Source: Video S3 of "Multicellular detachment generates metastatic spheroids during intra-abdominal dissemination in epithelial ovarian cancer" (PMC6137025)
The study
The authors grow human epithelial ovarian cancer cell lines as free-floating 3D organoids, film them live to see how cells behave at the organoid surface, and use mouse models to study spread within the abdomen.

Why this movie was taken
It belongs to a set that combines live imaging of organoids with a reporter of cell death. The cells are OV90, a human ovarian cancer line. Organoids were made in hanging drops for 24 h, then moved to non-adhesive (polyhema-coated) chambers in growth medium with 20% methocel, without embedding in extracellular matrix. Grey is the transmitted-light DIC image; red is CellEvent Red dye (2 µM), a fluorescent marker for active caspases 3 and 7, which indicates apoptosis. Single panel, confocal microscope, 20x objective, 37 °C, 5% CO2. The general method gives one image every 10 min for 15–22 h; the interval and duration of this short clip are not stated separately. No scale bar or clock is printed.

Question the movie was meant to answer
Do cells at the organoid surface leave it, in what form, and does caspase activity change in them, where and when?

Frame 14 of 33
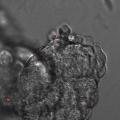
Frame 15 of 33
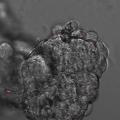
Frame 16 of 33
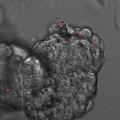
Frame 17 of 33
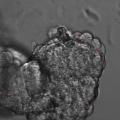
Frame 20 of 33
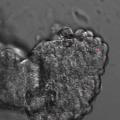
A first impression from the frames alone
A cell leaves the surface outline first, becomes caspase-3/7 positive later, and is still retained at the lobe. Seen: a dark body rounds above the lobe with no clear label in frames 14 and 18-21. A continuous lobe edge can be followed beneath it in frames 18-21. Signal appears in frame 22 and covers most of the body by frame 23. The labelled, increasingly granular body is still at the lobe in frame 33. Known: late caspase signal in a cell that has lost neighbours is expected for anoikis, but early apoptotic contraction can precede dye signal. Inference: loss of contacts may come before death, and shedding is incomplete, so displacement, caspase activation and release may be three separable steps. Tilt, and replacement of the original cap cell by another, remain possible.

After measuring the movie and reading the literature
Rounded-up cell shows death signal late, stays attached
On a ball of ovarian cancer cells, one already abnormal-looking surface cell rounds up above the surface, clearly shows a death-enzyme dye several frames later, and has not left by the end of the film; the paper's own Figure 3a shows this same cell doing this.

A cell at the surface of an ovarian cancer organoid could die because it has lost its neighbours, or lose its neighbours because it is dying. The first reader saw a cell round up, turn on the caspase-3/7 dye later and stay put, and suggested three separable steps. The test that would settle the order, a junction reporter with z-stacks and a caspase inhibitor, cannot be run on these files.

The visible order holds for this one body. Excess red is low in frames 14-21 (0-630), rises to 1858 in frame 22 and 4431 in frame 23, and exceeds 6000 in frames 25 and 27. Shifting the measuring disc by 3 px leaves the two groups apart. The body is still on the lobe in frame 33 and moves with it (r=0.79 and 0.90), though shared drift weakens that test.

Several results cut against the fuller reading. Frames 16 and 19 already carry weak red, and the file erases weak colour in most blocks. Red falls to zero in frame 32 and returns in 33, so single-frame absence means little. A dark granular body sits at the cap from frame 1 and a different red body lies beside it in 12-13, so a healthy cell leaving a smooth outline is not shown. A dark neck still joins body and lobe in 14-17.

The OVCAR3 single-cell movie, S5, repeats the pattern: protrusion by frame 4, red within tissue background until about 19, clearly above it from 22, and the body still at the surface at frame 43. That makes 2 of 2 single-cell caspase movies, both chosen as examples. In S4 a body rounds with weak red and no later jump in the frames measured, so strong signal does not always follow rounding, and weak red is not diagnostic.

The best account is that a compromised surface cell rounds up, the dye signal becomes strong afterwards, and the body remains stuck or tethered. Dye accumulation lags enzyme activity (established knowledge), so early apoptosis may have driven the rounding.

The source paper shows this event. Figure 3a follows the same lobe from a barely tinted body at 0-20 min, to red at 60 and 130 min, to a bright body still on the lobe at 360 min; its OVCAR3 row shows a longer lag. The text reports rapid apoptosis of single cells as they leave, and stalks. A gut review already describes shedding before caspase-3 signal and calls the causal order controversial.

What remains is a small caution: in these two examples the 'detached' dead cell had not been released when filming stopped. The finding is ordinary and already in print.

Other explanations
1. Apoptosis starts first, below dye or codec detection, and drives rounding: about 50% as the causal order (compatible with the visible order above). For: dark granular body from frame 1, weak red at 16/19, reddish tint at 10-20 min in Figure 3a; the dye accumulates after enzyme activity (established knowledge). Against: no earlier death marker was imaged; weak red of the same size occurs in an S4 body without a later jump.
2. Contact loss first, then anoikis (the paper's reading): about 35%. For: lag in S3 and S5. Against: a neck persists; contacts not imaged.
3. Body replaced or merged through tilt and refocus: about 15-20% for frames 14-17, about 10% for 18-33. For: red neighbour at 12-13. Against: one body followed by eye from 18 and moving with the lobe.
4. Free debris or a free cell resting on the lobe in viscous methocel: about 15%. For: no clear neck late. Against: neck early and co-movement, although drift is shared.
5. Red jump is only focus or codec: about 10%. For: red drops to 0 at 32 and returns at 33. Against: sustained red in 22-29 and the same trend in the published figure.

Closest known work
Nearest: PMC6137025 (source, opened): same cell, same order, same retention in Fig 3a. Left as new: only a frame-by-frame red measurement and naming the retention, which is not a new biological result.
PMC9027054 (passages opened), review of gut shedding: cites Marchiando et al. for shedding seen before caspase-3 signal, calls cause or consequence controversial, and describes caspase-3-positive cells still integrated in the layer. Same question of order; differs in tissue (monolayer, TNF). The Marchiando original was not found or opened.
PMC7349681 (passages opened), review: extrusion begins, sometimes finishes, before late apoptosis markers such as phosphatidylserine. Differs in marker and in monolayers.
PMC12619527 (passages opened), review: extrusion as precursor of anoikis. Same general order; not ovarian organoids.
PMC8832966 (abstract only): gut turnover unchanged without caspases 3 and 7, so shedding can be separable from executioner caspases.

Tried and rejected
Frame interval from Figure 3a: panel 130 min resembles frame 25, but earlier panels could not be matched to unique frames and 360 min lies beyond the clip or in another plane, so no lag in minutes is claimed for S3 from the movie. Loss of red in 30-32 read as true loss of signal: rejected, it returns at 33. Weak red at 16/19 read as true caspase onset: not accepted, S4 shows the same level without a later jump. S5 red at frame 19 as onset: withdrawn, it is at the tissue background limit. Red spots inside the lobe in 27-33 as engulfed fragments: not pursued, no z data. Two searches gave nothing closer.

